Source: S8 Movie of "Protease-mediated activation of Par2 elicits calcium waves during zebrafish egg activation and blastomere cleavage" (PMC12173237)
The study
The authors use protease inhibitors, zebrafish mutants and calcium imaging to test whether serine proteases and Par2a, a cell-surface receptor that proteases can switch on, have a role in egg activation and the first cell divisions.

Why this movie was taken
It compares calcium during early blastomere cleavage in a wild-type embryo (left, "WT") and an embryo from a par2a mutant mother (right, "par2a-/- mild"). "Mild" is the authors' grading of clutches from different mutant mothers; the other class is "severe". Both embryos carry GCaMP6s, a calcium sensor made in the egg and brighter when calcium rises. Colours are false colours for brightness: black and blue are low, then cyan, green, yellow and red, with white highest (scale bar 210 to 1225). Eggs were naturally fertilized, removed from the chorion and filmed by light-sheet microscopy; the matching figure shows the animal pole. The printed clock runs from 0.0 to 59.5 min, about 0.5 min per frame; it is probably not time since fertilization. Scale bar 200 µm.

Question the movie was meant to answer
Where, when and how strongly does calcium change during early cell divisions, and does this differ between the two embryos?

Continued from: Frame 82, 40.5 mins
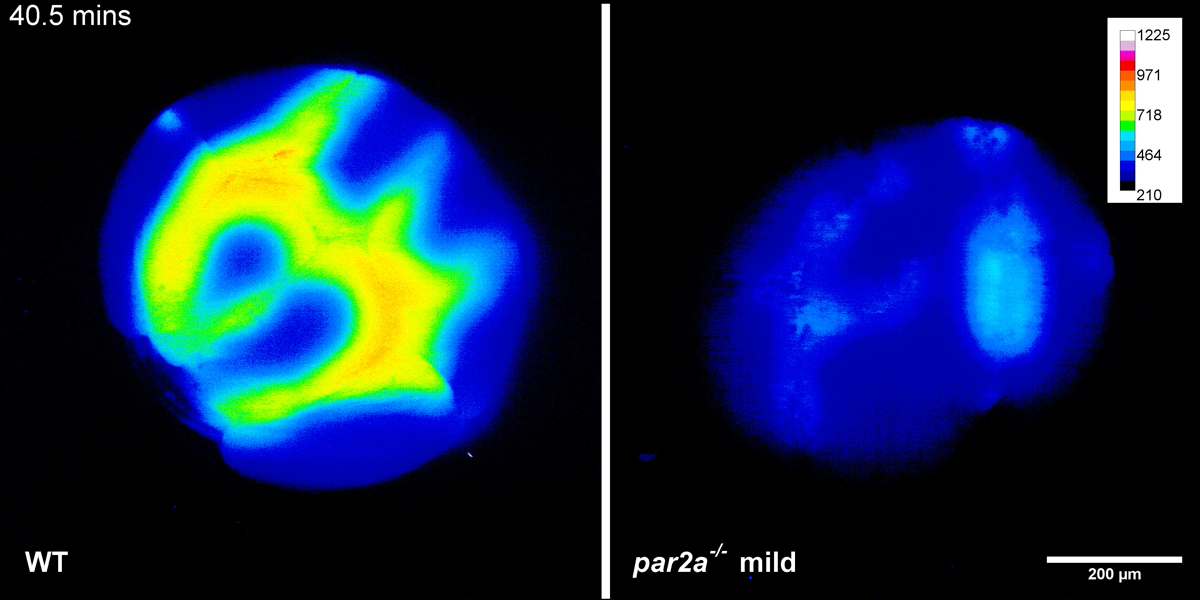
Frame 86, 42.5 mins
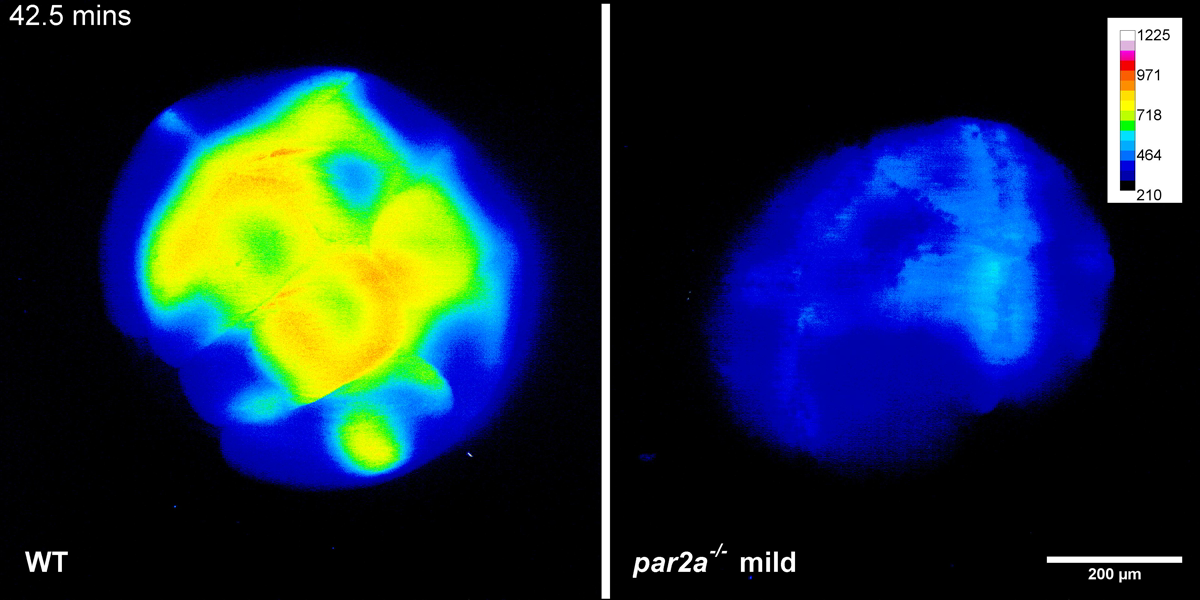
Wild type has ended its lull with an abrupt new round of calcium release, probably the start of fourth cleavage, about 21 min after third-cleavage onset. At 41.5 min one low-calcium core begins to fill, its floor rising from about 370 to 540, while a lobed neighbouring cell brightens and an isolated spot ignites in a cell near the notched margin. By 42 min that core and its neighbour are both flooded to about 690-710. Sharp, straight edges around active areas suggest that membranes now confine release to individual blastomeres; one lies along the earlier first furrow and another probably along a third. This interior flooding is stronger and more widespread than before, as if self-amplifying store release outran re-uptake. By 42.5 min the flooded centres ease toward 630-670 and the spot begins to separate from the band, so re-uptake is probably starting to refine the pattern.

The mutant reactivates at nearly the same time but stays near 450-535. Its third-furrow island reaches the marginal spot at 41.5 min, retracts at 42, then extends again with two branches around a core. A patch in its other half brightens during that retraction, arguing against illumination flicker. Cycle timing again looks preserved while release remains weak and intermittent.

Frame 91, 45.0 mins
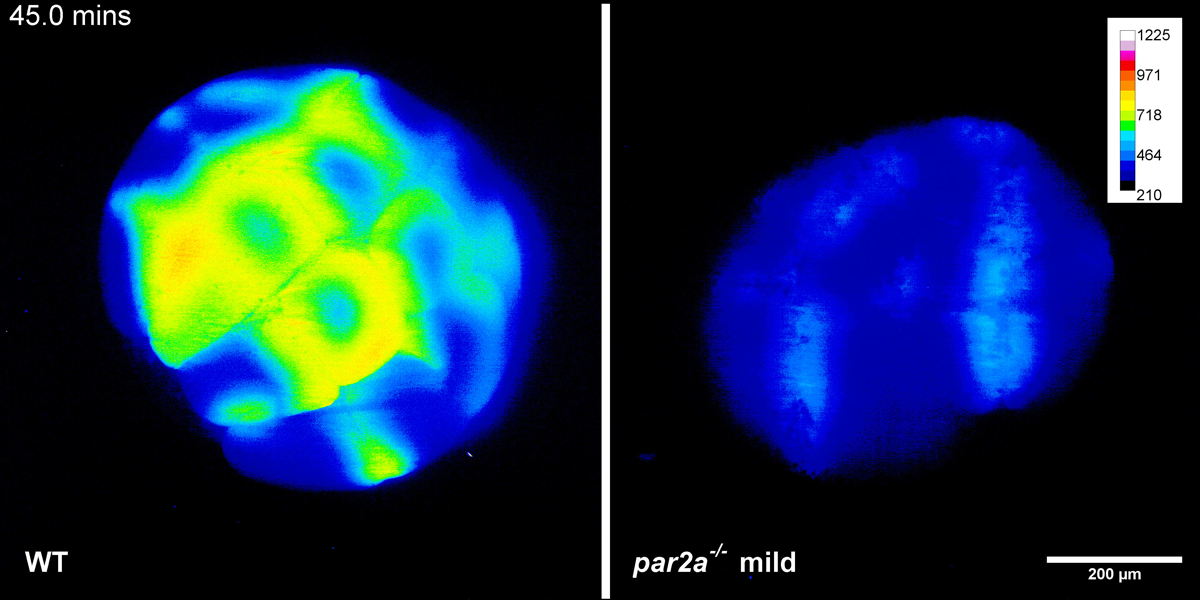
Wild type is turning its flooded interiors back into rings, one cell at a time. The two central cores stay near 650-720 until about 43.5 min, so the refining I described at 42.5 was premature. One core then drops to about 500 by 44 min and its neighbour by 44.5, while the surrounding cytoplasm holds 750-850; the first partly refills by 45. The straight line between them runs to the first-furrow notch, so it is probably the first-cleavage membrane, which lets each side clear calcium independently. The lobed neighbouring cell also develops a low core, and a marginal spot joins the central band at 43 min before that link weakens. Re-uptake is probably winning inside cells while release continues near furrows.

The mutant now holds its steadiest calcium in two parallel strips, one in each half, that follow the third-furrow lines. The stronger strip stays near 480-500 and stretches to the margin; the other builds from about 410 at 43 min to 460 at 45 and nearly reaches it. Branches between the strips appear and vanish between successive frames, at 42.5, weakly at 43.5, and at 44.5 min, so pulses recur about once a minute, near the sampling limit. Release is therefore weak but lasting on the third furrows, and brief elsewhere.

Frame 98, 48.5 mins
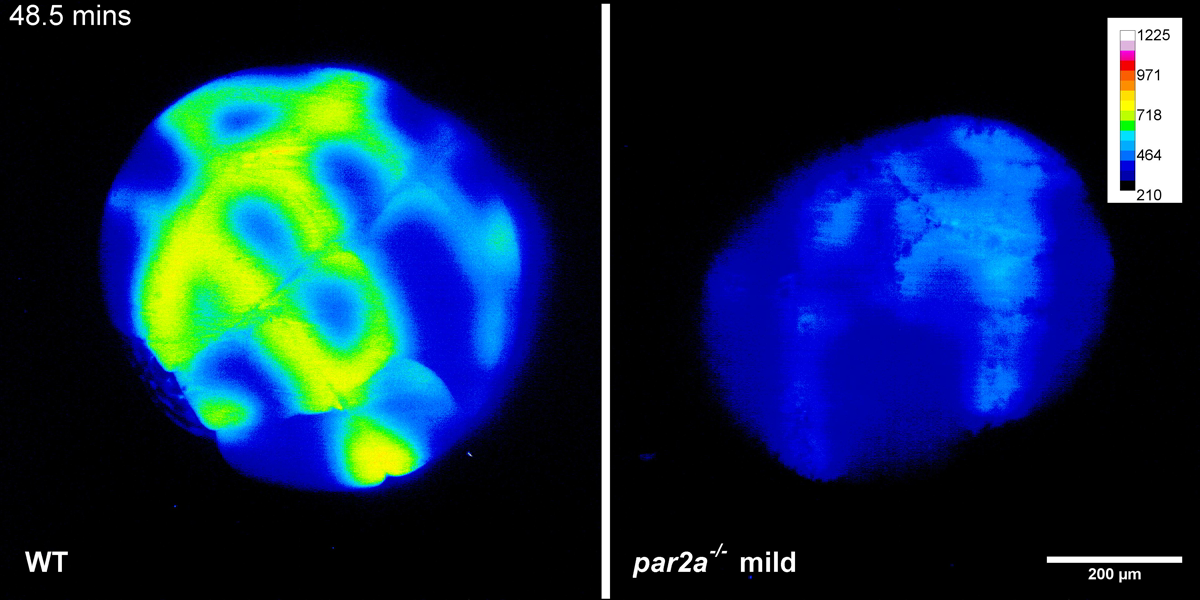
Wild type keeps confining calcium to its furrows, but cells on either side of the first-cleavage line now fire at different moments. Both central cores widen and fall to about 390-430 by 47 min as the surrounding band narrows. At 48 min one floods to about 830 and clears by 48.5, while the other, across the line, is lowest at 48 and refills around its rim before and after. The ring around a marginal core on that second side appears at 47.5, is lost at 48 and returns at 48.5. A membrane between two independently pulsing groups explains this best. Near the opposite margin, a spot becomes heart-shaped around a new notch, consistent with a fourth furrow ingressing parallel to the second.

The mutant's branches link across the blastodisc at 45.5 min, vanish by 46, return at 46.5 and 47.5 and broaden at 48.5, still only about 430-500. They flank a jagged dark line that coincides with the earlier first-cleavage boundary, so they probably mark release beside older membranes. A second dark line cuts one third-furrow strip at right angles, as expected for a fourth-cleavage membrane. The strip in the other half rose with the branches at 45.5, so a strict alternation between halves is not supported; it then largely fades.

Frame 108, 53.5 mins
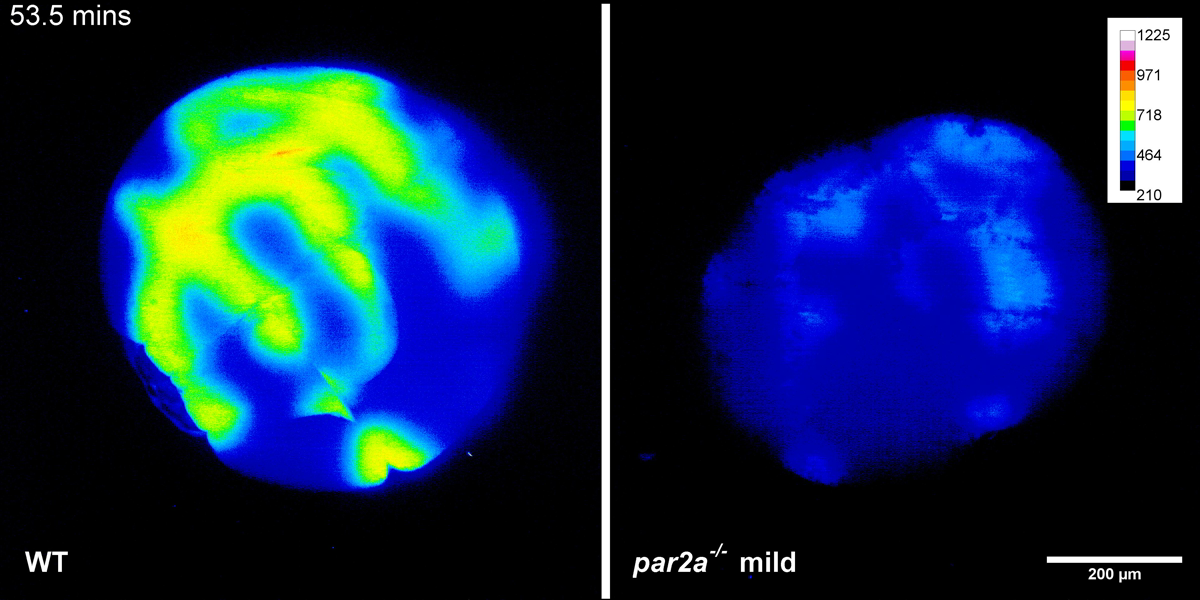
Wild type is losing furrow calcium beside the heart-shaped spot while renewing it on the opposite side, and until 52.5 min the two sides pulse in opposition. Near the far margin a ring opens at 49, 50, 51 and 52 min and closes half a minute later each time, swinging between about 370 and 650. Calcium around the central core across the first-cleavage line tends to peak in the opposite frames. This suggests that store release and re-uptake cycle about once a minute, separately on each side of a membrane, although a period this close to two frames cannot be measured reliably. The far ring then stays closed and its band reaches about 800, extending a branch to a formerly faint marginal arm. The opposing central ring thins from 51 min, leaving a small patch and a sharp-edged sliver probably bounded by membranes.

The mutant's branches pulse in the same alternate frames, rising at 49.5 and falling at 50. Shared timing in two embryos could be chance or an imaging alternation, but outlines stay steady and parts of each embryo disagree, so simple flicker is unlikely. At 51 min both third-furrow strips are still lit, near 420-480; by 52 they have largely gone. Mostly islands remain, including a paired spot at the margin, and one patch re-fires by 53.5 at about 460. Lasting third-furrow release in the mutant has probably ended.

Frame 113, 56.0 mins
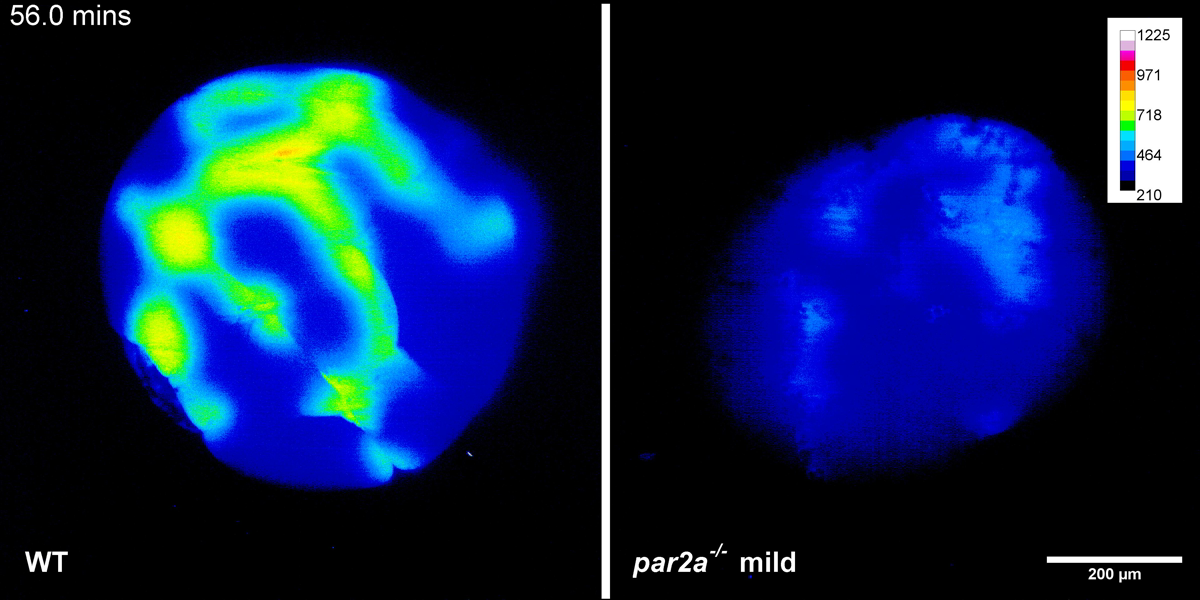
Wild type is now trimming furrow calcium across the whole blastodisc, so the renewal I described at 53.5 was temporary. The bands narrow while still holding about 750-830 in places, the cores darken below 450, and the strip along the notched margin breaks into separate spots by 56 min. The heart-shaped spot fades to about 500-550. Re-uptake probably now leads generally, about 14 min after fourth-cleavage onset.

Two neighbouring regions still fire in turn. The end of the central ring lights to about 730-800 at 54 min and again at 55, while the sharp-edged sliver across a straight line lights at 54.5 and 55.5. This line is not the first-cleavage one: it runs at right angles to it, parallel to the second furrow but about 100 µm away, so it is probably a fourth-cleavage membrane. Two independently pulsing daughters explain the turn-taking best, although sampling every half minute may hide the true period.

The mutant also fires in scattered single pulses, near 450-490. An inner patch appears only at 54 min, stopping at the dark line that crossed its third-furrow strip, and a straight-edged wedge in the other half appears only at 55.5, suggesting that membranes confine its release too. By 56 min one patch broadens as that wedge vanishes, so release is still triggered but does not build lasting bands.

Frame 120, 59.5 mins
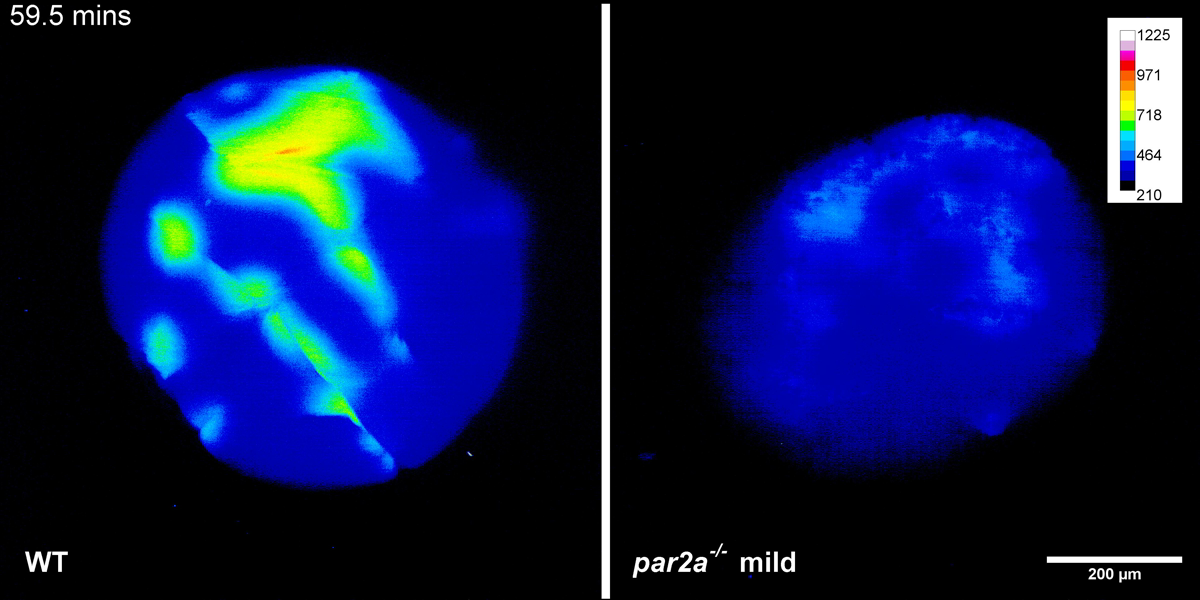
Wild type ends the movie by withdrawing calcium into a few furrow sites, about 18 min after fourth-cleavage onset. The oldest crossing, where the first and second furrows met, falls from about 650 at 53.5 min to 440, so age alone does not keep a furrow active. The strongest site, still 700-820, lies about 150 µm away, where a second-furrow arm meets a third furrow. The branch to the far margin fades from about 550 to background, and the spots along the notched margin shrink. Thin strips also remain along the probable fourth furrow. The end of the central ring still fires at 56.5, 57.5 and 59 min, but at 58 and 59 the cytoplasm across the straight line is lit too, so strict turn-taking was too strong. That line now reaches the margin as a sharp calcium boundary, supporting a fourth-cleavage membrane.

The mutant keeps firing separately in each half at about 410-460: an inner patch lasts only one frame at 56.5, and one marginal patch strengthens at 59.5 as another stays dim. Across the movie, it roughly keeps the timing and layout of release but not its strength, and it held lasting calcium only on some furrows. With one embryo each, unequal sensor could contribute to the amplitude gap.

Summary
Cleaving zebrafish blastomeres release calcium locally, probably from internal stores through IP3 receptors, where furrows form, and re-uptake then confines or clears it. At 0 min, wild type already held calcium along presumed first and second furrows; the four arms formed a cross by about 4-9 min. First-furrow calcium collapsed around 18-20 min as a deep notch formed between blastomeres. Third cleavage probably began at 20.5 min, when new domains ignited and joined into rings around low-calcium cores by 24.5 min. These rings opened by 40.5 min. A second abrupt round at 41.5 min, probably fourth cleavage, flooded cell interiors by 42 min before rings re-formed by 45 min. Regions on either side of the first-cleavage line then tended to pulse in opposition, and calcium retreated to a few furrow sites by 59.5 min, fading where the two oldest furrows cross. The mutant followed roughly the same schedule and layout: second-furrow strips peaked near 680, and third-round branches mostly stayed at 400-540. Many branches broke repeatedly, but two strips along its third furrows lasted until about 51 min, while marginal notches and probable new membranes still formed.

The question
Calcium rises along and beside furrows, in rounds about 21 min apart, with roughly minute-scale pulses within them. Wild type usually holds 750-900 in continuous bands and rings, easing to 750-830 late; the mutant is weaker, more broken and mostly shorter-lived, although timing and placement are similar. Compare 0 and 20 min for second-cleavage strength, 34.5 min for rings versus islands, and 45 and 59.5 min for later persistence.

The movie answers where and when clearly for these two embryos, but the effect of losing Par2a only partly. There is one embryo each, relative intensity without a sensor reference, possible differences in depth or health, and no rescue. It does not test proteases. An independent commentary also calls the contribution of Par2a and IP3 to cleavage calcium unsettled (PMC12176225).

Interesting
1. The mutant's deficit changes with time. Its peak above background is about 0.45 of wild type at the start, 0.58 late in second cleavage, 0.4 by 31-41 min and 0.3 at the end. Both embryos decline, the mutant more. A fixed linear sensor difference explains this poorly; failing store refilling or IP3 production might. Moderately sure, since GCaMP6s is nonlinear and bleaching or depth could contribute. Test with a co-injected reference dye, an ER calcium sensor and IP3 uncaging across cycles.

2. Mutant notches and apparent membranes form despite weak calcium (20, 34.5 and 48.5 min), and its third furrows keep weak calcium for many minutes. Furrowing may need only a low calcium threshold, with stronger release supporting membrane joining or adhesion. Fairly sure of the notches, less of their completion. Test with a membrane marker and graded calcium chelation, measuring furrow depth and later cell separation.

3. Wild-type regions separated by straight lines pulse independently: one core fired at 48 min while its neighbour stayed low, and a ring near the far margin opened and closed every other frame from 49 to 52.5 min. One line matches the first furrow and a later one a probable fourth furrow, so membranes may isolate self-amplifying release. In zebrafish voltage imaging, furrow signals likewise become less synchronized from the 8-16-cell stage (PMC9688842). Fairly sure of the independence, not the mechanism or true period, because pulses lie at the sampling limit and the mutant's branches changed in the same alternate frames. Test with membrane labelling, imaging every few seconds and IP3 uncaging in one cell.

